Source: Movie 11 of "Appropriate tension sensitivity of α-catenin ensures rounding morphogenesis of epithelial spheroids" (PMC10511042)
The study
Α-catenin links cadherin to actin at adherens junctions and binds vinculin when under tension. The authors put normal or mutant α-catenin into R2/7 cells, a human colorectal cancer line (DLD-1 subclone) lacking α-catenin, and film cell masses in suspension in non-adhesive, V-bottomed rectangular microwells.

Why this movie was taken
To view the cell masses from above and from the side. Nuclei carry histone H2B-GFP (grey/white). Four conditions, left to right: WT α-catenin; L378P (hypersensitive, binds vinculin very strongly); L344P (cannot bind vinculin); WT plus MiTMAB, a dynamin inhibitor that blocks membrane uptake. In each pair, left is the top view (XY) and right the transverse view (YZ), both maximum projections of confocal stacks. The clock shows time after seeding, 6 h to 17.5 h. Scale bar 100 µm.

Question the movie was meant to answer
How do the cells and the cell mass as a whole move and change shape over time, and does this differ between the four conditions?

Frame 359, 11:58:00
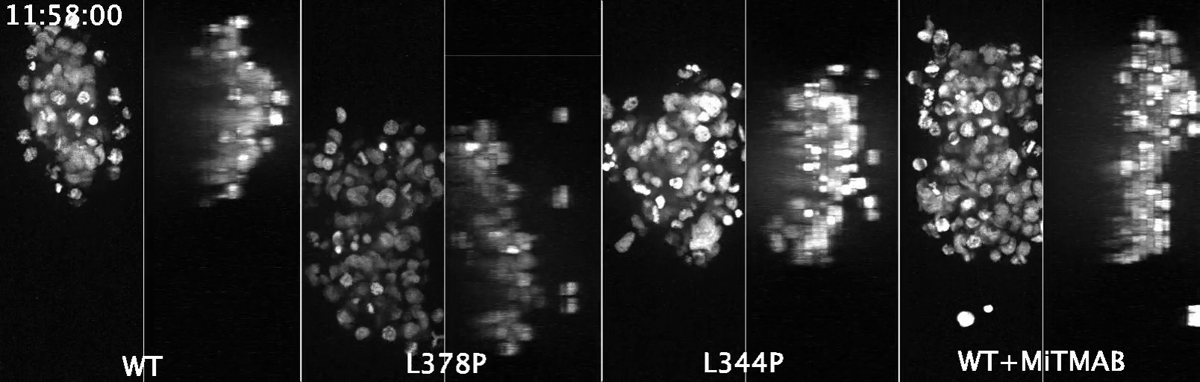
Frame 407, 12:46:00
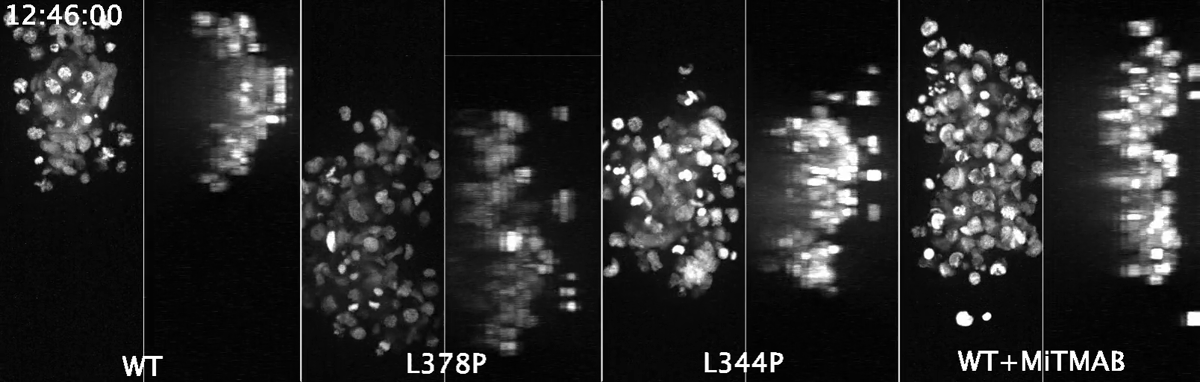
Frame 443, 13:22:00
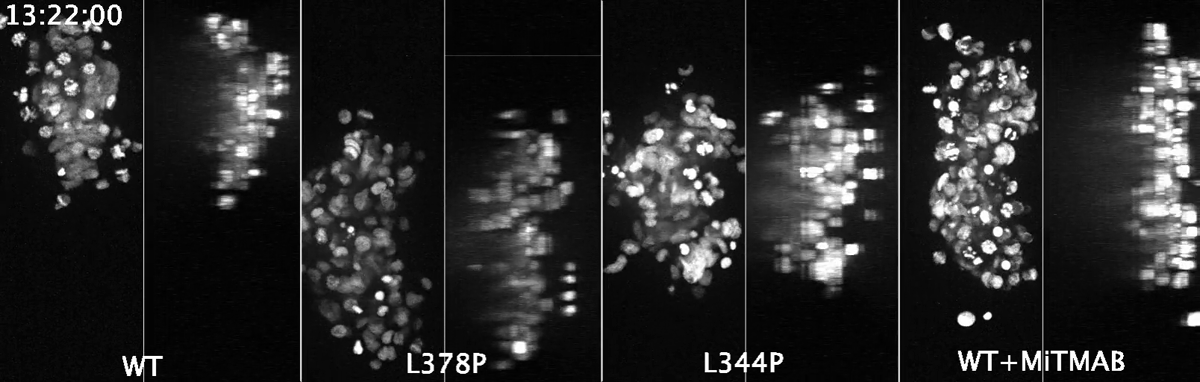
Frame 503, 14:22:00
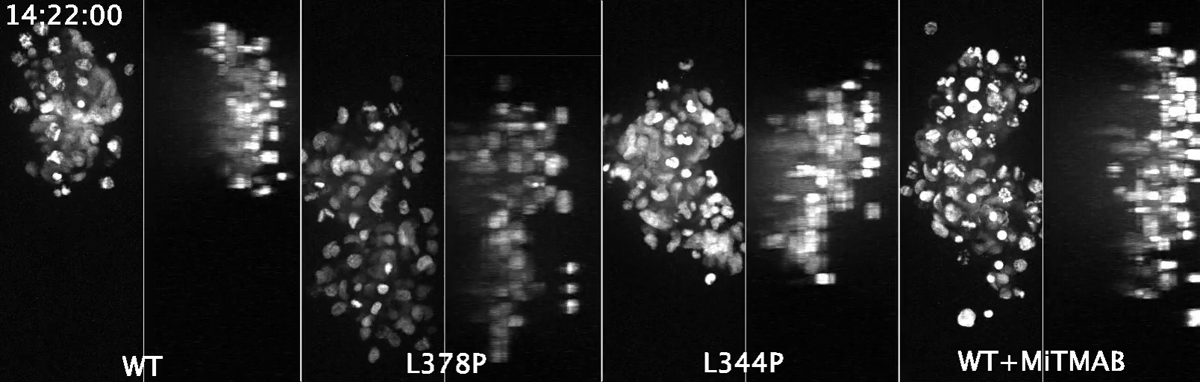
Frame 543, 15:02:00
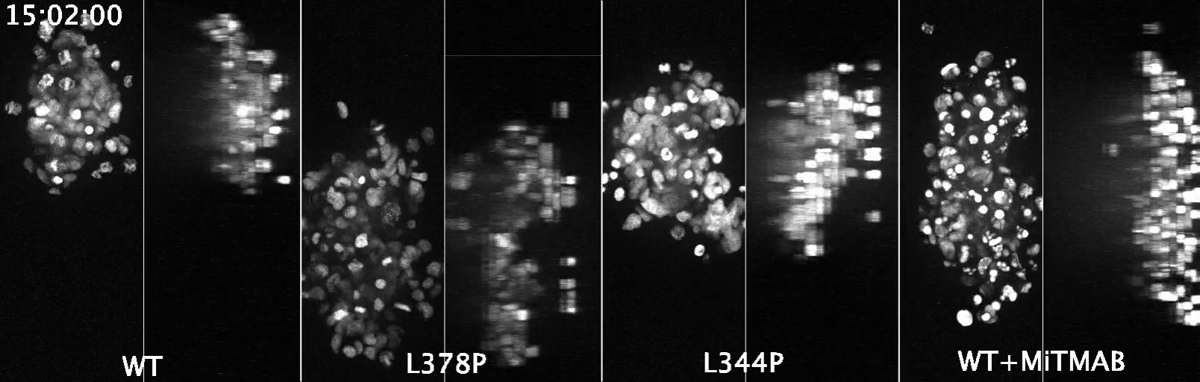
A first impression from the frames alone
Cross-shaped and three-armed mitotic chromatin persists for about an hour in untreated WT cells. Seen: a cross-shaped chromatin figure lies at the trailing end from 12:34 through about 13:32, and a cell in the same place is left trailing at 13:52. Three-armed figures occur at the margin nearby. Knowledge: such shapes are typical of multipolar metaphases, which arise from extra centrosomes or an earlier failed cytokinesis, and in other cells loss of substrate adhesion can cause cytokinesis failure. Inference: growth in suspension, confinement or light dose may be producing tetraploid cells even without drug or α-catenin mutation. The paper's question does not address this.

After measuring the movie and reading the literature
Stalled, multi-armed cell divisions in one clump
In one filmed clump of wild-type cells, several dividing cells at the edge stayed stuck for hours, three of them with chromosomes in Y or cross shapes, and one cross-shaped cell then split its chromosomes three ways.

The cause cannot be tested with these files: there is no unlit control, no attached culture, no spindle label and no second nuclear movie of WT cells. What can be tested is whether the shapes and their persistence are real, and they are.

At the lower end of the one untreated WT mass, an isolated cell carries four-armed chromatin from about 12:16 to 13:44. As it tumbles it shows Y, V and bar profiles, as a rigid multi-winged chromosome plate should. It is probably the cell with condensed, unaligned chromosomes seen there from 10:53, though it is half hidden for part of that time. At about 14:05-14:11 its chromatin opens into three crescents, then three pieces, also apart in the transverse view. I read this as a tripolar anaphase. It is the only cell followed to an exit, and its later fate is lost.

It is not alone. Of 11 distinct cells chosen because they looked mitotic, 7 stayed condensed for at least 1.8 h, and 3 of those were persistently three- or four-armed; the other 4 could not be followed. Choosing cells already in mitosis favours long ones, so this is not a frequency. By eye, the WT mass holds about 15 mitotic figures at 10:00, against a few in each mutant, with many in WT+MiTMAB. My two automatic measures did not confirm this contrast; they were unspecific, and panel brightness differs, so I treat the contrast as unproven.

The first reader's observation stands, and an hour was an underestimate. The interpretation is partly supported: multipolar spindles are likely, but no failed cytokinesis was seen, and the cross was already condensed hours earlier. A mitotic delay followed by loss of pole integrity fits known biology: extended metaphase yields extra poles and three- or four-way segregation, and delay fragments centrosomes. Light is a plausible source of delay: the legend gives a 10 s interval for 11.5 h, and blue light prolongs mitosis in RPE1 and BJ-5ta cells. Against it, both mutants were filmed as long and look less affected, and that light study saw no severe abnormality. Clone differences, weak adhesion, confinement and earlier tetraploidy all remain possible.

The source paper analyses displacement and folding; neither the text passages read, Fig. 7, Fig. S9 nor the supplementary legends report mitoses. This is one more instance of known biology, mainly a caution that some tracked WT cells were stalled in mitosis. A low-light repeat with centrosome staining would decide.

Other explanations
1. Tetraploidy from earlier failed cytokinesis (first reader). About 15 % as main cause. For: crosses fit four poles. Against: 0 failed divisions were traced, but only the cross was traced back (to about frame 285), before which a failure could lie unseen. Not excluded.

2. Clone-specific defect of the WT H2B-GFP line. About 20 %. For: many figures in WT and in WT+MiTMAB, few in mutants by eye; Methods isolate single clones. Against: one clump per condition; automatic counts do not confirm the contrast; MiTMAB may itself disturb division.

3. Suspension, weak adhesion or confinement. About 15 %. For: the stalled cells are rounded at the margin; confined HeLa cells give crosses, delay and 3-5 daughters (PMC3382600); adhesion-linked Myo10 protects HeLa poles (PMC12121739). Against: mutants in the same well type look less affected by eye; the cross is not visibly squeezed. Margin bias may be visibility, since inner cells are blurred.

4. α-catenin genotype. About 5 %. Both mutants, opposite in vinculin binding, look alike; cannot be separated from clone.

5. Overlap, apoptosis or projection. Below 5 % for the cross: it is isolated, its arms turn together, then it segregates; pyknotic bodies nearby are smooth and brighter. Projection remains open for the plate-to-Y change in n389.

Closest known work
Nearest opened: PMC3149067: extended metaphase leads to scattering, spindle rotation, extra poles, and 3-4 way anaphases. Same kind of event; differs in HeLa/RPE1, drug or genetic arrest, with spindle markers.

PMC10620154 (opened): blue light prolongs mitosis under 3D H2B imaging; adherent cells, no severe abnormality.

PMC3382600 (opened): cross and triangular plates, delay and multi-daughter divisions in HeLa squeezed to 3-7 µm. Closest in shape.

PMC5474744 (opened): delay fragments centrosomes; about 10 % multipolar in RPE1.

PMC12121739 (opened): adhesion-linked Myo10 and pole integrity.

PMC3274476 (opened at search terms): H2B mitosis in spheroids; the terms multipolar and tripolar returned nothing.

PMC2719800 (abstract): multipolar spindles common but multipolar anaphase very rare in CIN colorectal cells. PMC6721694 (abstract): multipolar divisions after heat.

What is left as new: only the instance, in one suspended R2/7 WT aggregate.

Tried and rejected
Texture count with tracked cells as control: flagged about 25-80 % of objects depending on panel and time, not specific, and did not show more in WT than in the mutants beyond a few objects. Top-hat count: WT fell over time, also counts interphase nuclei. Template tracking: seeds lost at the stage shift near 411-417; ringA389, ringB389 and L2_389 drifted onto other nuclei, and b241 and r2_241 did so before about frame 241; L389 lasted 38 min; r241 duplicated n389. Bipolar-to-multipolar conversion in n389: not claimed. Search for a prior failed division: cross only, to about frame 285, uninformative. Not measured: light dose, bleaching, rate of normal anaphases, mitotic entry-to-exit times.

